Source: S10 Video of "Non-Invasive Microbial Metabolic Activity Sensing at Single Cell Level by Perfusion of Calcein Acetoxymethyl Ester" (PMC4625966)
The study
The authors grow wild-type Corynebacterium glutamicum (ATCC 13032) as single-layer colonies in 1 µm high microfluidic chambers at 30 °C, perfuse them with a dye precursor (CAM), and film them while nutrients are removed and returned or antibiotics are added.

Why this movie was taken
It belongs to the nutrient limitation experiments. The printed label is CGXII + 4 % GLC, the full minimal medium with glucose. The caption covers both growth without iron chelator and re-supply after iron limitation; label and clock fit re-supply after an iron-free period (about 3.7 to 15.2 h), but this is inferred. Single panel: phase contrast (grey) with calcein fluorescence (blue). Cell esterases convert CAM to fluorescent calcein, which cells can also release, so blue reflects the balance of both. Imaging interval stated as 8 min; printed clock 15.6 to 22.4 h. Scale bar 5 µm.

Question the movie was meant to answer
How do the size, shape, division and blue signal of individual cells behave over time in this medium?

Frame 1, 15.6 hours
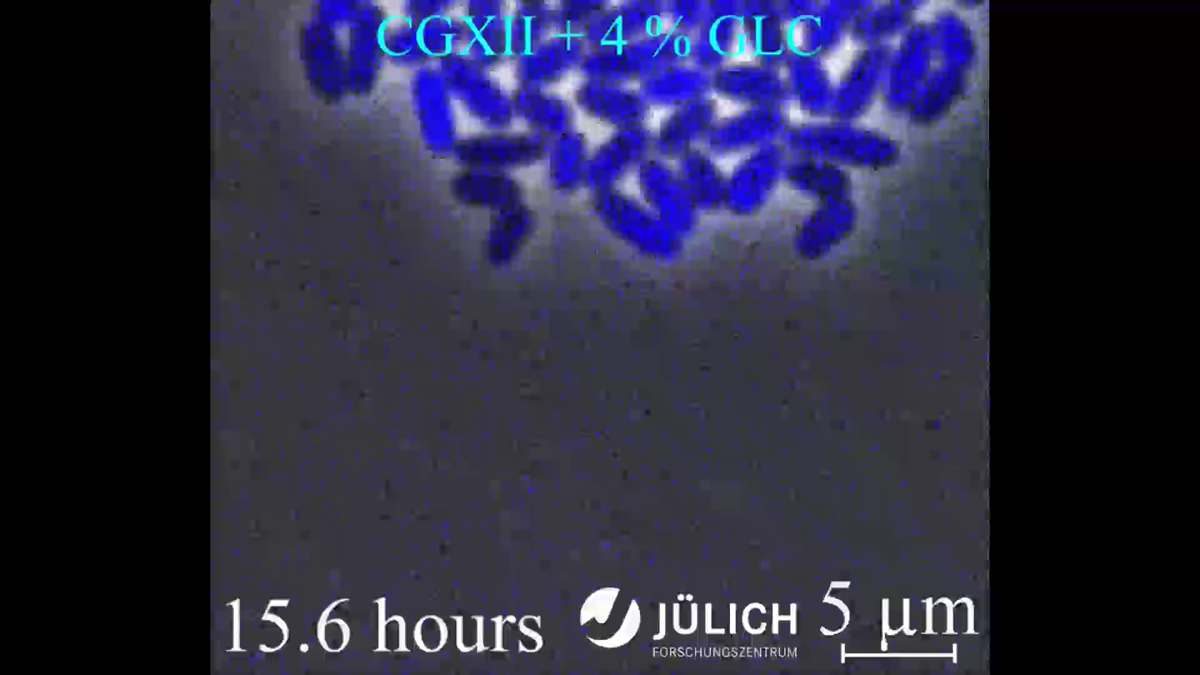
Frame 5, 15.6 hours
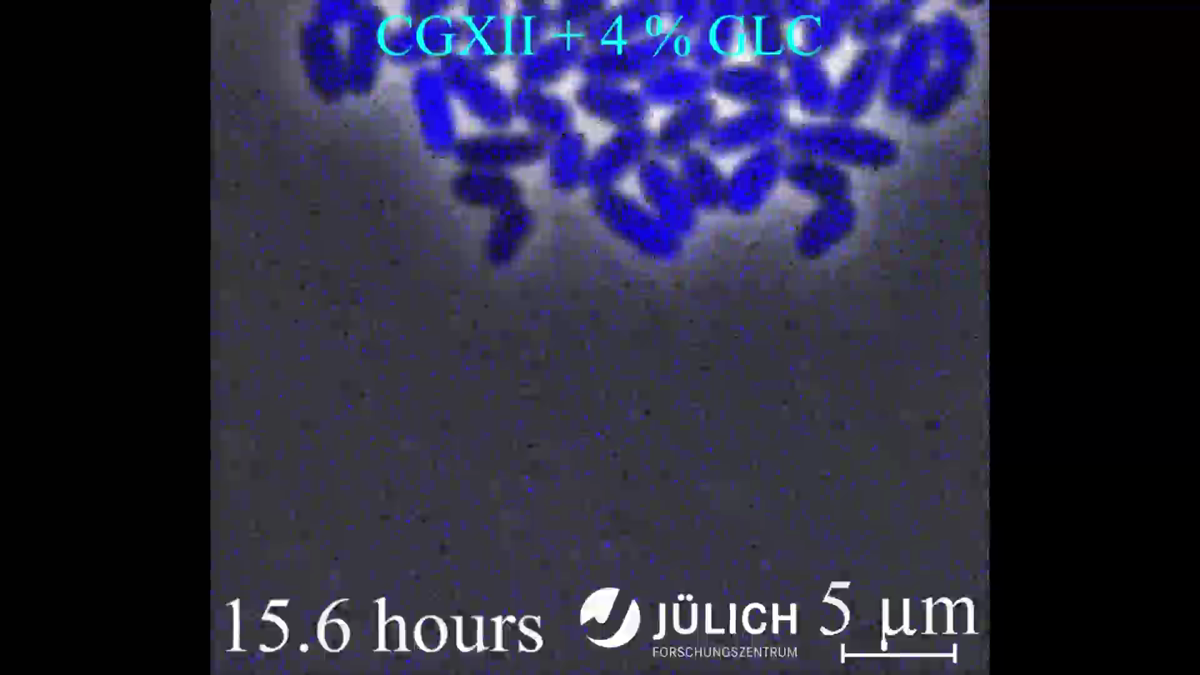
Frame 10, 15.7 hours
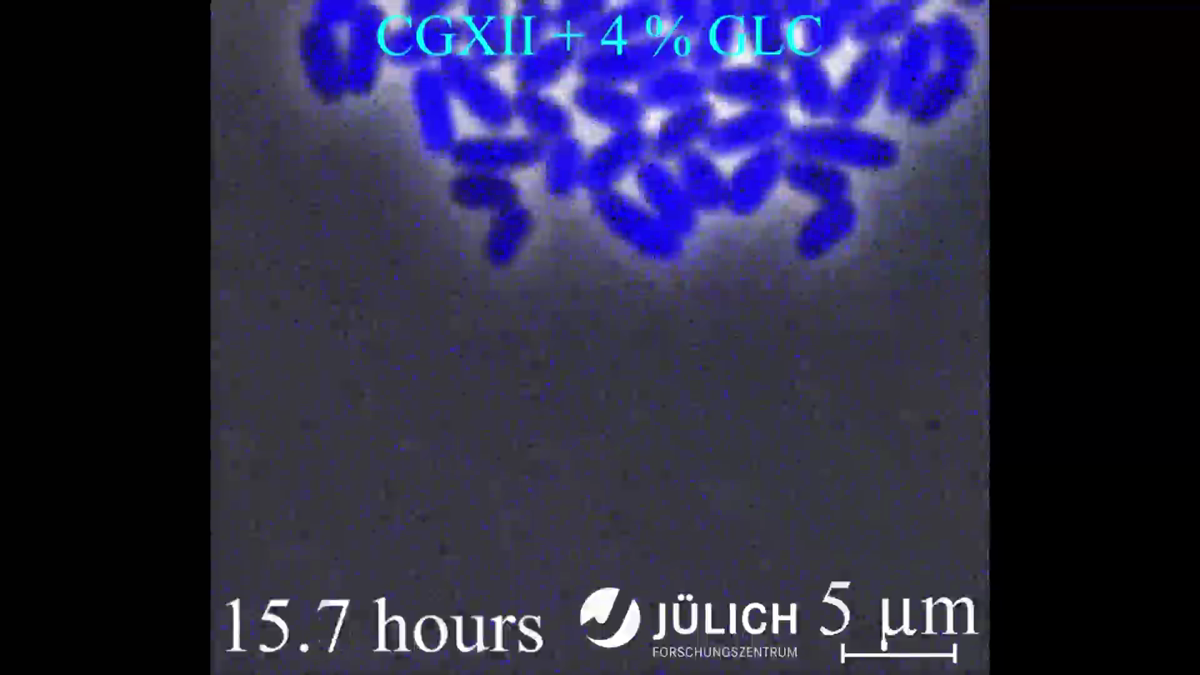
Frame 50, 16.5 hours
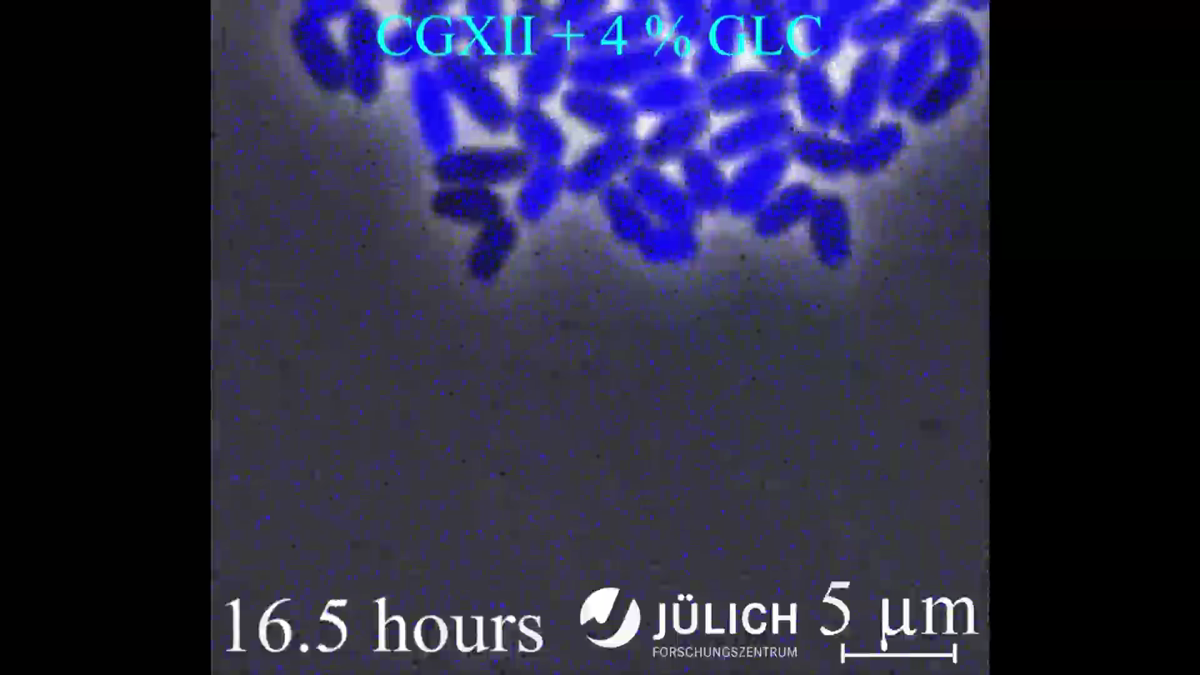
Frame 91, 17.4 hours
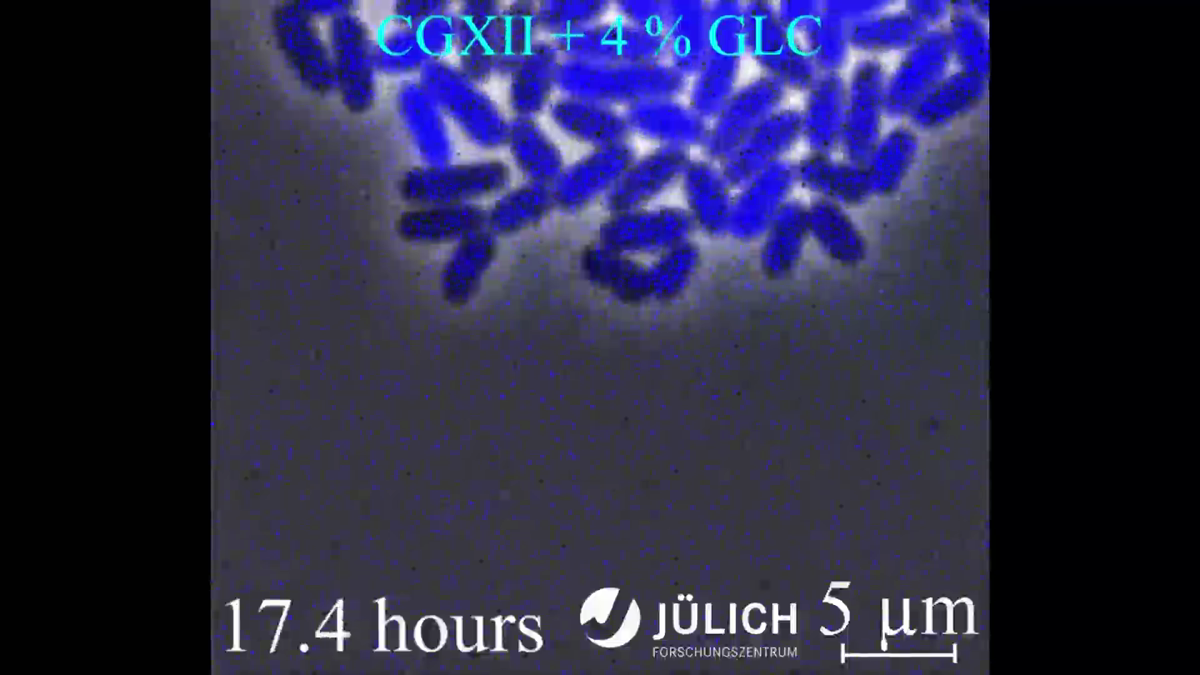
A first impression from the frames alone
Cells dim at the end of starvation are the first to lose the calcein gained after the medium switch. Seen: this trio is already darker than its neighbours at 15.6 h. It brightens with the whole colony at 15.7 h, then drops sharply between about 16.0 and 16.2 h, while most interior cells stay near the top of the display range for an hour or more. The ranking of cells therefore survives a large common perturbation. Inference: the trio carries a pre-existing state, such as high export capacity, low esterase activity or a different envelope, that was set during iron starvation and predicts its response. Contact with neighbours and position do not explain it alone, because the central edge cells are equally exposed and stay bright.

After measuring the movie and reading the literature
Dim cells stay dim after iron returns
When iron is returned to starved bacteria, cells that were dim with the dye flare and fade while largely keeping their brightness order for about an hour, but the movies do not establish that dim cells fade first, because bright cells hit the top of the display range.

Three tests the claim needs could not be run here: unclipped fluorescence across many colonies, lineage tracking of the trio, and exporter or esterase mutants. What follows rests on two colonies.

Iron-starved corynebacteria hold a fairly steady calcein level, a balance of dye conversion and export. When iron returns, the colony flashes and fades. The first reader saw a dim marginal trio flash, fade early and stay dim, and inferred a pre-set state that predicts response.

The cells are real. S10 is a crop of the S7 colony. The trio is 1st, 2nd and 4th dimmest of 105 cells, rises 1.75-2-fold and falls back within about 25 minutes of its peaks. It was dim from 14.3 h. The single-frame drop in S10 is partly compression; S7 shows a decline over several images.

Brightness order survives the flash: rho 0.84 at the peak (96 of 105 cells) and 0.82 at 16.27 h (88 of 105) in S7, 0.91 (54 of 55) and 0.84 (52 of 55) in S6, also with edge distance removed. One measurement disagrees: in S8, a close-up of the S7 colony, the order is no longer detectable by about 16.4 h (0.24, n=17). The paper already shows the main effect: Fig 8A draws a bright lineage mostly above its siblings before and after iron return (text).

Whether dimness predicts early loss is not established. In S7, 61% of cells peak near the display ceiling, and identical kinetics seen through that ceiling give a stronger link with fractional loss (-0.83) than observed (-0.57; S6 -0.86 against -0.73). Time to half-loss of the gain is not significantly tied to dimness in either colony (0.19, 79 cells; 0.24, 45 cells), and the pair ties with eight other S7 cells. Unclipped S8 shows no link. 

Against this, among less-clipped cells (peak <195) dim ones lose a larger fraction: partial rho -0.51 (n=22) in S7 at 16.1 h, weaker at 16.27 h (-0.36, p=0.10), and -0.64 (n=20) in S6 at 16.27 h; S6 gain-normalised loss at 16.1 h agrees (-0.39, p=0.004). Edge distance is a further contributor.

So I favour stable cell levels scaling a shared flash, with clipping and edge effects, at about 65%. Peak-matched S7 cells do differ (two of six lost 27-40%, four lost 2-10%), so clearance varies. Why is untested: calcein alone cannot separate uptake, esterase and export.

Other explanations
1. A pre-set state in the trio (high export, low esterase, altered envelope) that makes it clear dye early. FOR: the <195 subsets above; of six S7 cells with peaks of 169-181 and data at 16.27 h, the rod lost 40% and 93 lost 27%, while 1, 65, 103 and 107 lost 2-10%. AGAINST: half-loss time does not follow dimness in either colony; the trio is one cluster of 3 cells. Cause untested: the signal cannot separate uptake, hydrolysis and export. About 20% for the trio, about 15% as a colony-wide rule.
2. Edge position (medium exchange, or less blurred light from neighbours). FOR: pre-signal follows edge distance (rho 0.52 S7, 0.44 S6); fractional loss too (-0.46, -0.53 at 16.27 h), and half-loss time (0.24, p=0.03; 0.42, p=0.004). AGAINST: rank persistence survives partialling; some edge cells are bright (109, 2: pre 153-155). A contributor (about 50%), not the whole cause.
3. Video compression. FOR: one-frame step at frame 34. AGAINST: smoother decline in S7. Explains abruptness only.
4. Focus or lamp change. AGAINST: mean background blue stays at 66.6-68.8 over frames 1-59. Unlikely.
5. Lysis of the trio. AGAINST: a lysed cell in S8 (regions 21 and 22) stays near-black with almost no flash; the trio flashes and levels off at about 70-105.

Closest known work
Nearest: PMC4625966 (source, opened). Same colony, dye and flash; bright lineages stay bright. Left as new: only a cell-by-cell rank correlation in two colonies, and an unresolved test of loss time against rank.
PMC5007472 (opened, keyword passages): same dye in C. glutamicum, viable cells moderate and tolerant cells intense; about antibiotics and death, not iron return.
PMC4822139 (opened, keyword passages): E. coli state at entry to starvation predicts order of growth resumption; same idea of memory, different organism and readout.
PMC4850422 (not opened, search abstract only): persisters accumulate less drug through enhanced efflux; similar reasoning, different setting.
PMC10359894 (not opened, search abstract only): lineage memory of an efflux-control operon.

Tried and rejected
All-cell fractional loss against pre-signal (-0.57 S7, -0.73 S6): set aside because a clipped identical-kinetics null exceeds it. The null omits real kinetic noise, so being stronger than the data is not proof. Restricting to peak <195 leaves 19-22 cells and disagrees with my reading for fractional loss; gain-normalised loss in the same subsets is n.s. (S7 -0.38, p=0.08 and -0.13; S6 -0.30 and -0.19, partial). Half-loss times: observed in 63 of 105 S7 and 36 of 55 S6 cells; among only those, rho 0.16 and 0.18, n.s. Cells lost from tracking early were dropped. Template tracking failed at drift and division and was replaced. S10 ROI traces fail once cells rearrange. S8 segmentation is rough (some regions misassigned). First crops missed the colonies. No tool calls remained (40 used) for further tests.

